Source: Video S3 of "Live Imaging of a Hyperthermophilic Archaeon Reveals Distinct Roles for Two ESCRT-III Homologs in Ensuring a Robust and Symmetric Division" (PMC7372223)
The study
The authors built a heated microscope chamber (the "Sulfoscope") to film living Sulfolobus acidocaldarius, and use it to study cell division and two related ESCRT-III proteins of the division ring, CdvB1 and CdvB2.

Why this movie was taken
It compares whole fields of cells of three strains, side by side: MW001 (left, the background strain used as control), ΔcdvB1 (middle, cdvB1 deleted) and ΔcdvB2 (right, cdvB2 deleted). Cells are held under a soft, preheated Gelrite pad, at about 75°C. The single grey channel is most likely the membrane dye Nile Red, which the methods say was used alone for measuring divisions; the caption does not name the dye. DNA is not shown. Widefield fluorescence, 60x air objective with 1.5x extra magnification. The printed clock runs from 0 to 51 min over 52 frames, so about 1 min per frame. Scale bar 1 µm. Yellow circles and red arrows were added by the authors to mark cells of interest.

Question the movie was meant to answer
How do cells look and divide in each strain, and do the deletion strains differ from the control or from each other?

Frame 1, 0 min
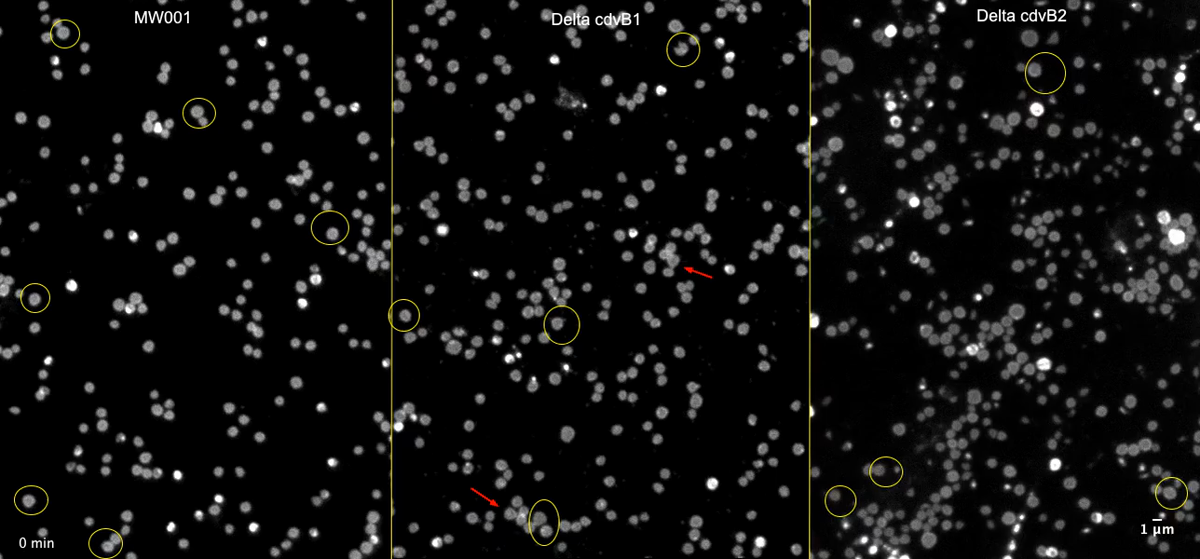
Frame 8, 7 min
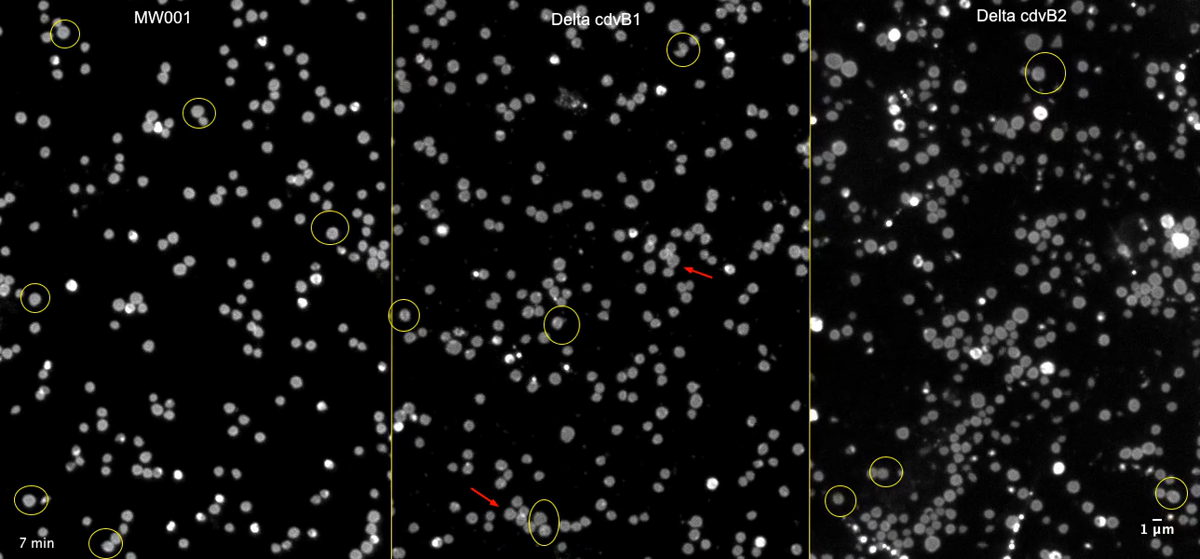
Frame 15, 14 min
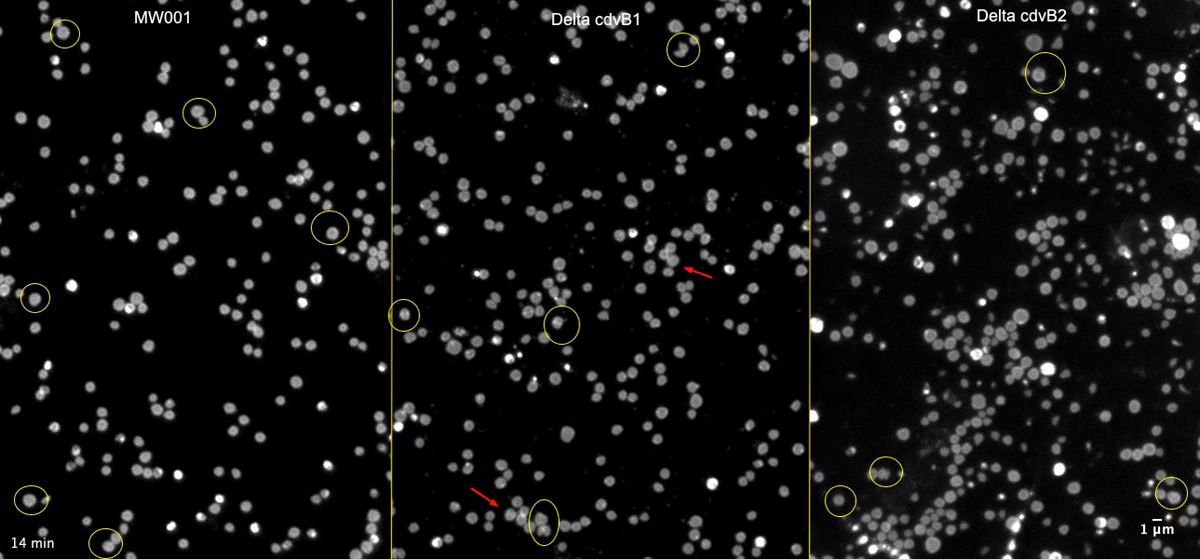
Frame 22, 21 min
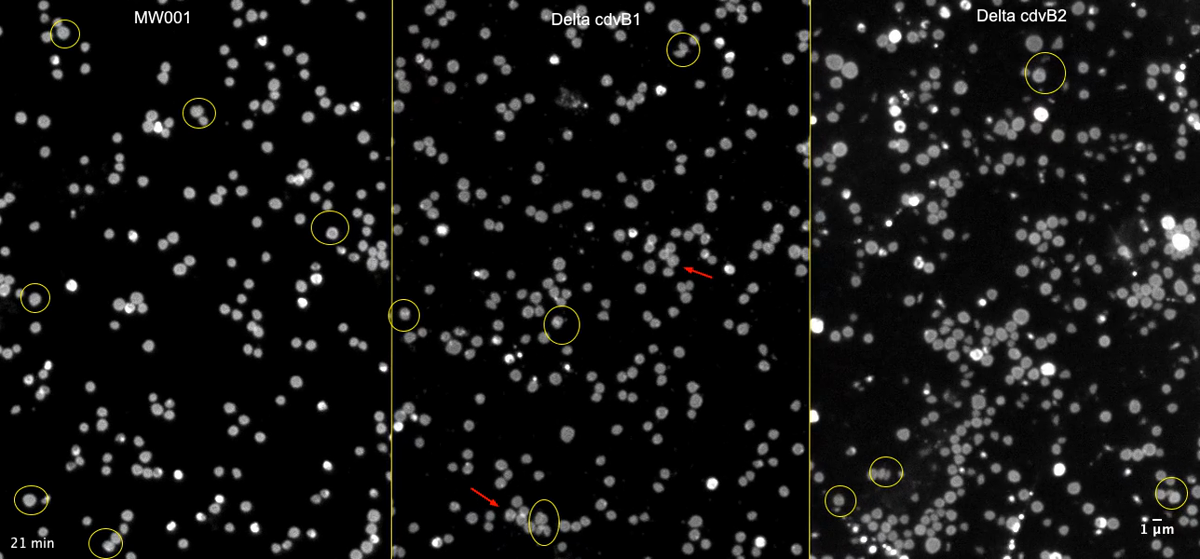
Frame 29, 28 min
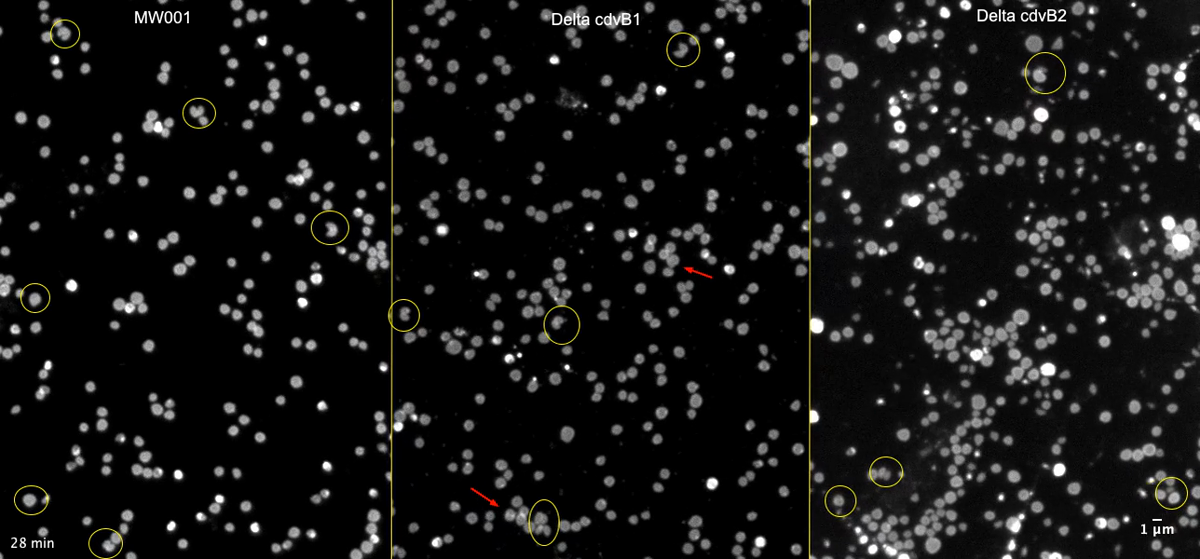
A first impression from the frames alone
ΔcdvB2 cells cut off-centre and shed small, possibly genome-free daughters. Three of four marked cells split into a large body and a small dim part, with roughly threefold area differences in two of them, while the fourth and one unmarked cell divide more evenly. The broad size range at 0 min fits earlier unequal divisions. CdvB2 is not an obvious positioning factor, since CdvA and CdvB are thought to set the site, so loss of centring after CdvB leaves would imply that the site must be actively held during constriction. The contrast with six roughly equal MW001 divisions is clear by example, but the cells were chosen by the authors and no ring is shown.

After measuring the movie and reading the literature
Losing CdvB2 makes Sulfolobus cells divide unevenly
In this movie three of five visible divisions of a heat-loving archaeon lacking the ring protein CdvB2 pinch off a small daughter instead of splitting in half, which is the main published result of the paper the movie comes from.

First, what this movie cannot show. The finding's own deciding test is daughter ratios in unselected ΔcdvB2 divisions. Two searches of the whole field found one unmarked division, and it looks roughly even. Both searches miss unequal cuts, recovering only 2 of 4 and 1 of 4 marked ΔcdvB2 cells, so no rate can be drawn. DNA and the division ring are not imaged.

What is seen is nevertheless clear. Sulfolobus normally divides into near-equal halves: 6 of 6 marked MW001 cells do, with smaller-to-larger ratios of 0.75-0.94 in five and about 0.98 in the sixth where the outline is clean. In ΔcdvB2, 3 of 4 marked cells pinch off a small, dim part at ratios of 0.28-0.40, and the fourth is 0.55-0.62. Each small part grows out of its parent in 3 of 3 frame-by-frame strips. The body left behind keeps 77-89% of the parent's area, against 48-56% in five MW001 cells. The observation is confirmed, with three rather than two cells being roughly threefold unequal.

Populations agree. Immobile ΔcdvB2 objects vary more in area (CV 0.57-0.65 against 0.35-0.38), and about 24% of objects, mostly small, drift, against 1-3%. Median size does not change. In Video S4, 3 of 3 chosen ΔcdvB2 cells divide unequally. In Video S5 the empty-plasmid strain has 50-56% drifting objects against 5-9% in the CdvB2 rescue, although the size CV falls only from 0.55-0.58 to 0.45.

The interpretation is right in its main part and overstated in one. The source paper concludes that CdvB2 holds the ring in place after CdvB is lost. It plots area ratios for at least 50 cells per strain, a rescue, and rings that are centred while CdvB is present but displaced once only CdvB1 remains. I did not test cause or mechanism; slippage is inferred by the authors from fixed cells. 'Possibly genome-free' is not visible here, and the paper says most unequal daughters keep a chromosome, with ghost cells only from extreme cuts.

One weak hint remains: by eye, the notch was off-centre when first visible in the 3 marked unequal cells. I did not measure its position over time.

Verdict: real and repeated, and the headline result of the source paper, shown even in its graphical abstract. It is not a new finding.

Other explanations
1. Passing small cells mistaken for daughters. For: loose small bodies are abundant. Against: bud continuous with parent in 3 of 3 strips, and parents lose 11-23% of area. Likelihood 0.03.
2. Author selection creates the contrast. For: 0 of 1 unmarked division is strongly unequal. Against: population size spread and loose bodies; Figure 4D, at least 50 cells per strain. Likelihood 0.03; not excluded by this movie alone.
3. Daughter tilted or out of focus. For: widefield, small part dimmer. Against: the uppermost small daughter stays small while free and tumbling, and the remaining body stays near parent size in 3 of 3. Likelihood 0.03.
4. Ring assembled off-centre from the start. For: notch looks off-centre when first visible. Against: centred CdvB and CdvB+CdvB1 rings in ΔcdvB2 (Figure 4G). Not testable here. Likelihood 0.1.
5. Pad, heat or dye damage. For: panels are separate recordings, and the ΔcdvB2 panel drifts and brightens. Against: empty plasmid and rescue differ; flow cytometry of unimaged cells agrees (Figures 4E-F). Likelihood 0.03.

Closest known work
PMC7372223 (opened; source, nearest): same strain, same movie, same claim, same mechanism. It differs only in limiting ghost cells to extreme cuts. Nothing in the finding is left as new.
PMC10017037 (opened, passages): patterned CdvB/CdvB1/CdvB2 ring and Vps4 block in S. acidocaldarius; passages read do not treat ΔcdvB2 asymmetry.
PMC12557731 (opened, passages): in rarer asymmetric divisions DNA clears from the future division site rather than mid-cell; related to genome inheritance.
PMC11796394 (opened, passages): order of action of ESCRT-III homologs in S. islandicus; cites virus-induced asymmetric division; different species and perturbation.
PMC7615534 (abstract only, not opened): review of ESCRT-III division and ring tethering.

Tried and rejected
Loose segmentation for size spread counted overlay circles and debris, giving control CVs of 0.64-0.73 against 0.97-1.23; replaced by a check. Automatic watershed on daughters over-split smooth bodies; pieces were summed or re-seeded. A check splits for the outer ΔcdvB2 cell and MW001 a failed on inspection. Early/late overlay gave no counts. Two searches for unselected divisions were insensitive to unequal cuts (2 of 4 and 1 of 4 marked ΔcdvB2 cells recovered), so no rate is given; several a check hits are overlay, halo or crowding errors. DNA content from dimness: rejected, no DNA channel.

